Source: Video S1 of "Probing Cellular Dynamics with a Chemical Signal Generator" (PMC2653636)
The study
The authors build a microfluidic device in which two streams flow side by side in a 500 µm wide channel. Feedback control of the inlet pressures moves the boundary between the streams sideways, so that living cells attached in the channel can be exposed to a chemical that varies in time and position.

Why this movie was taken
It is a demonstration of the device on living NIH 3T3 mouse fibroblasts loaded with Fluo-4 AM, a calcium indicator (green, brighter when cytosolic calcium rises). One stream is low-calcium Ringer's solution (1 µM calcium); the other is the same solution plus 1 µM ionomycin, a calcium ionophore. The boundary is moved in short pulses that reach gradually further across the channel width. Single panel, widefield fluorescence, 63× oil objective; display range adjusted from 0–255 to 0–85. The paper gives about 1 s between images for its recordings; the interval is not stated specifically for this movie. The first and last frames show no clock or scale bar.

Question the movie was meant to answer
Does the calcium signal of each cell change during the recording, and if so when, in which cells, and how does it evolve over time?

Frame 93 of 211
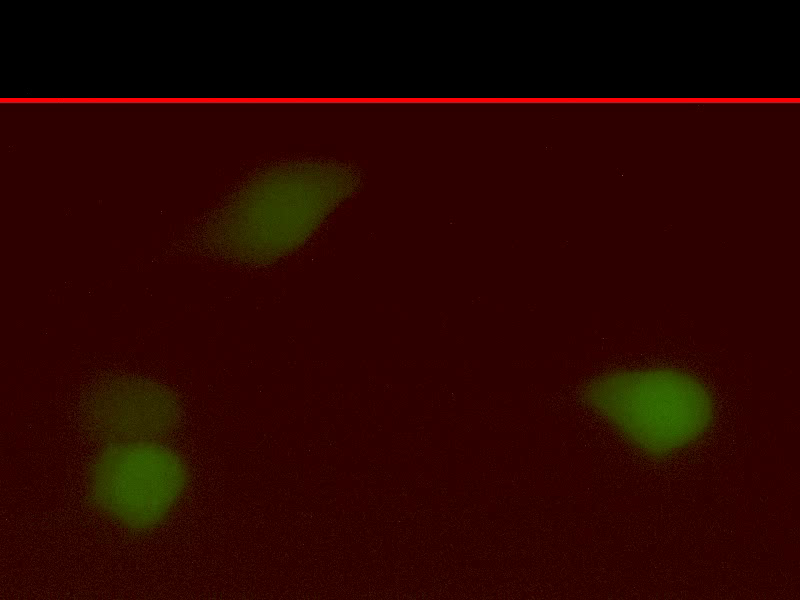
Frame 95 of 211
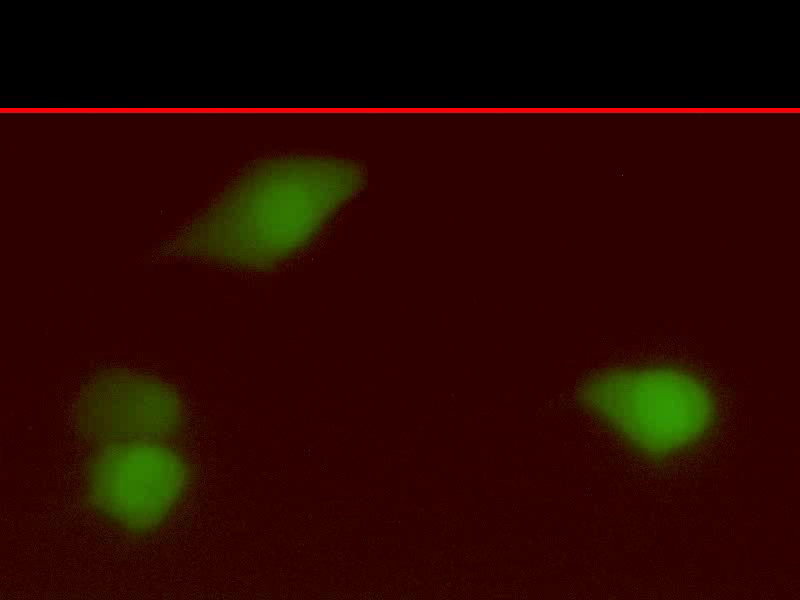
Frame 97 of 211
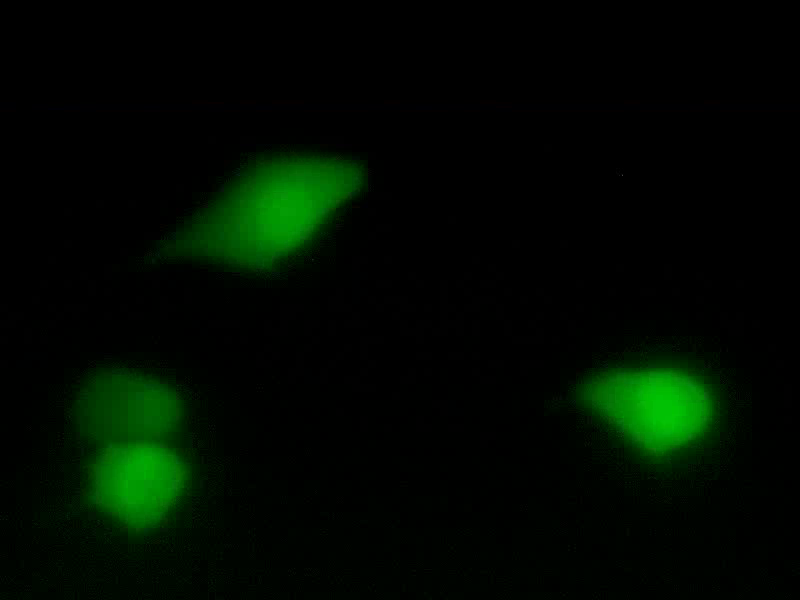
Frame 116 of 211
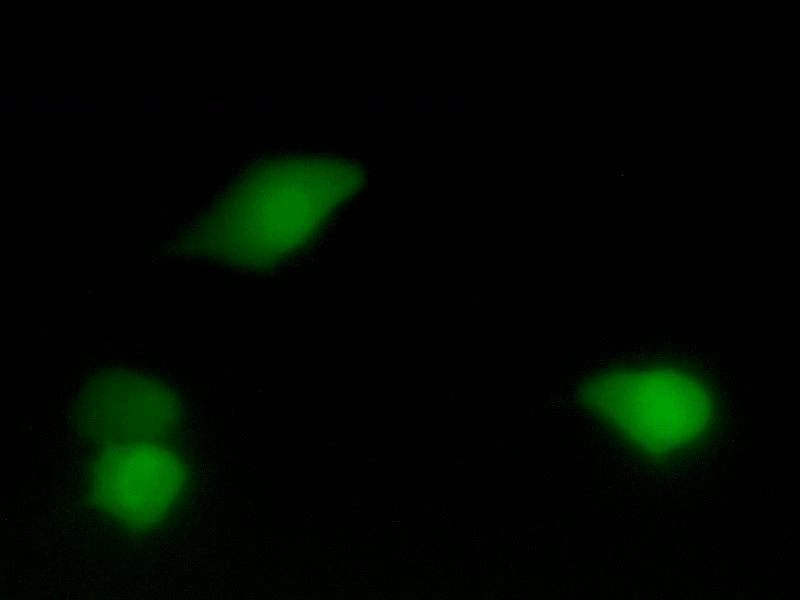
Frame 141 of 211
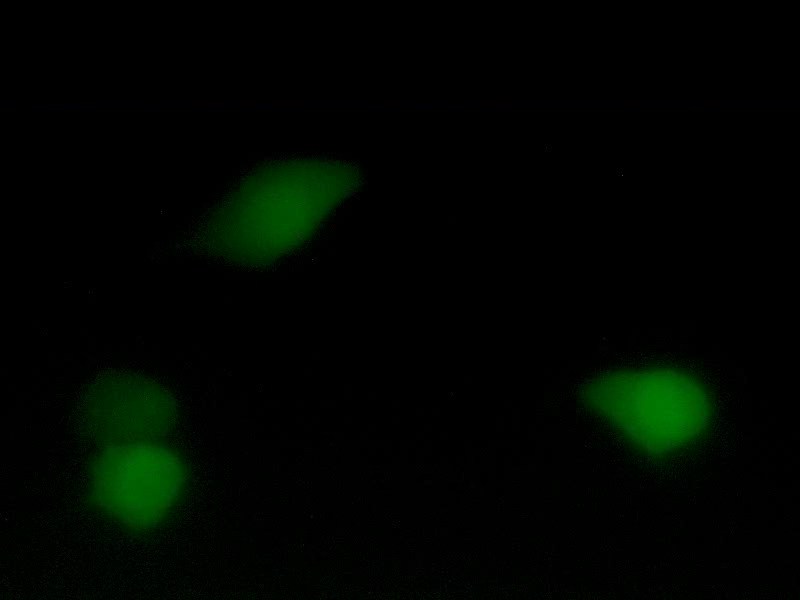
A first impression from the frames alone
The weaker third response follows the pulse, not each cell's exposure history. Seen, from the measured notes: from pulse two to pulse three every cell's Fluo-4 rise drops to about 70%. For the spindle-shaped cell this is first versus second exposure. The bright cell's own first and second exposures gave about equal rises, and it dropped only on its third. Inference: if each dose simply depleted each cell's ER, the drop should depend on how many doses that cell had received. A synchronous drop of the same size points instead to a shared cause, such as a weaker effective third dose or slow loss of calcium from all cells in the poor bath. One alternative keeps depletion alive: the bright cell lay near the stream edge in pulse one, so a smaller first dose could have hidden a later drop. In the third withdrawal (frame 157) the bright cell was still marked as covered when the spindle-shaped cell was not, yet the share was the same, so the last frame of coverage matters little. Saturation does not explain it, because the third peak is lower as well as the increment.

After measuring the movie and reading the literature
Equal third-response drop does not rule out depletion
In 4 of 4 fibroblasts the third calcium response was about 70% of the second, but a cell losing a fixed fraction of its stored calcium at each dose would do the same whatever its earlier doses, so this movie does not show that the pulse or the elapsed time, rather than each cell's history, caused the drop.

The observation is right: in 4 of 4 cells the Fluo-4 rise at the third pulse is 0.69-0.72 of that at the second, and the initial climb falls by the same share. The ratios are close though not identical; their 0.03 spread exceeds camera noise. The spindle cell did not respond to pulse one; the bright cell's first rise was 0.92 of its second in raw signal. Clipping, drift and dye compression do not explain the fall.

The deciding test, equal measured doses given to cells of different history, is not available in either movie, so the cause stays untested.

The first reader's inference does not follow. It assumes depletion must show a drop that depends on how many doses a cell has had. That holds only if each dose removes a fixed amount. If each dose removes a fixed fraction, third over second is the same in every cell. The fixed-amount version predicts 0.63 for the bright cell and 0.71 for the spindle cell; the data show 0.715 and 0.693. In Fig. 2e, the two cells I read show successive ratios of 0.49-0.64, near-proportional, but those cells shared every pulse.

The informative quantity is the bright cell's first response, and its dose is uncertain: its centre lay about 10.5 um inside a boundary with a 9 um standard error and a diffuse profile. With the boundary as drawn, fitting the other three cells predicts 0.89 under own-history loss, 0.66 under a weaker third pulse and 1.11 under time loss, against 0.92 observed. But a 5 um shift lets weaker-pulse (0.84) or time-loss (0.87) do nearly as well and spoils own-history. The movie alone cannot decide.

Other evidence leans towards own history. The paper's exposure estimate does not fall at pulse three. First responses late in recordings stay large: the spindle cell at about 200 s, and 3 of 4 first-dosed cells at Video S2's second pulse, with 1 of 4 small. Against it, Video S2 shows no common fraction (0.06-0.71), the already-dosed cell falls like a first-dosed one from pulse B to C (0.15, 0.14), and its apparent history effect from A to B (0.49) shrinks or vanishes after plausible dye correction (0.77-1.01). I therefore put own-history loss at about 0.7.

The authors already report smaller responses to later pulses, citing this movie, and suggest store depletion. Only the comparison between exposure histories is unreported, and it establishes no new mechanism. The ER as site of loss is inference.

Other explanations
1. Weaker effective third pulse, about 0.1. For: near-equal P3/P2; held-out fit acceptable with the line shifted 5 um. Against: same reservoir; the paper's estimated exposure is about 0.97 then 1.0 (cell 3) and 1 then 1 (cell 4), though these are model estimates; pulse 3 reaches further.
2. Loss with time in low-calcium medium, whatever the dosing, about 0.1. For: synchronous drop; held-out fit acceptable at +5 um. Against: first responses late in recordings are not small. The spindle cell's first, about 200 s into Fig. 4b's record, is 2.0 F/F0, against 2.1-2.3 at about 20 s in Fig. 2e; in S2, 3 of 4 cells first dosed at the second pulse rise 1.09-3.86, and 1 of 4 (covered 3 frames) 0.37. Different experiments, so imperfect.
3. Ionophore retained, changed calcium extrusion, or another regulatory change, about 0.1. Half-decay is 19-22 then 19-21 frames, against much faster extrusion.
4. Dye saturation, bleaching, focus: unlikely as sole cause. The third peak is lower, dye correction leaves 0.63-0.70, drift is small.

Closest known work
Nearest: PMC2653636 (opened, source paper): same cells, same drop, same depletion explanation. Left as new: only the comparison between exposure histories, which does not decide the cause.
PMC4053414 (opened at selected passages): carp retinal horizontal cells; in calcium-free Ringer's the second caffeine application gave no response and refilling needed outside calcium. Same idea; differs in cell, drug, and complete rather than 30% loss.
PMC7468156 (opened by keyword): returned passages not relevant.
Other hits seen as openings only; none describes brief repeated ionomycin pulses with differing cell histories.

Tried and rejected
My earlier claim that Video S2 shows own-history decline is withdrawn: the already-dosed cell's second rise is 0.49 of its first in raw signal, but 0.77-1.01 after assumed dye correction (maximum 8x or 6x rest), and its second pulse covered 10 frames against 5. Fixed-amount depletion: disfavoured by flat P3/P2, given fitted pulse-1 doses. Four-cell fits, line as drawn: rms 0.035 own history, 0.110 weaker third, 0.079 time loss; with a free shift 0.033-0.042 for all three, so the fit does not decide. It also takes its loss fraction from P3/P2. Clipping, repeated frames, bleaching, dye nonlinearity and baseline decay checked. The dim cell may carry glow from its bright neighbour.

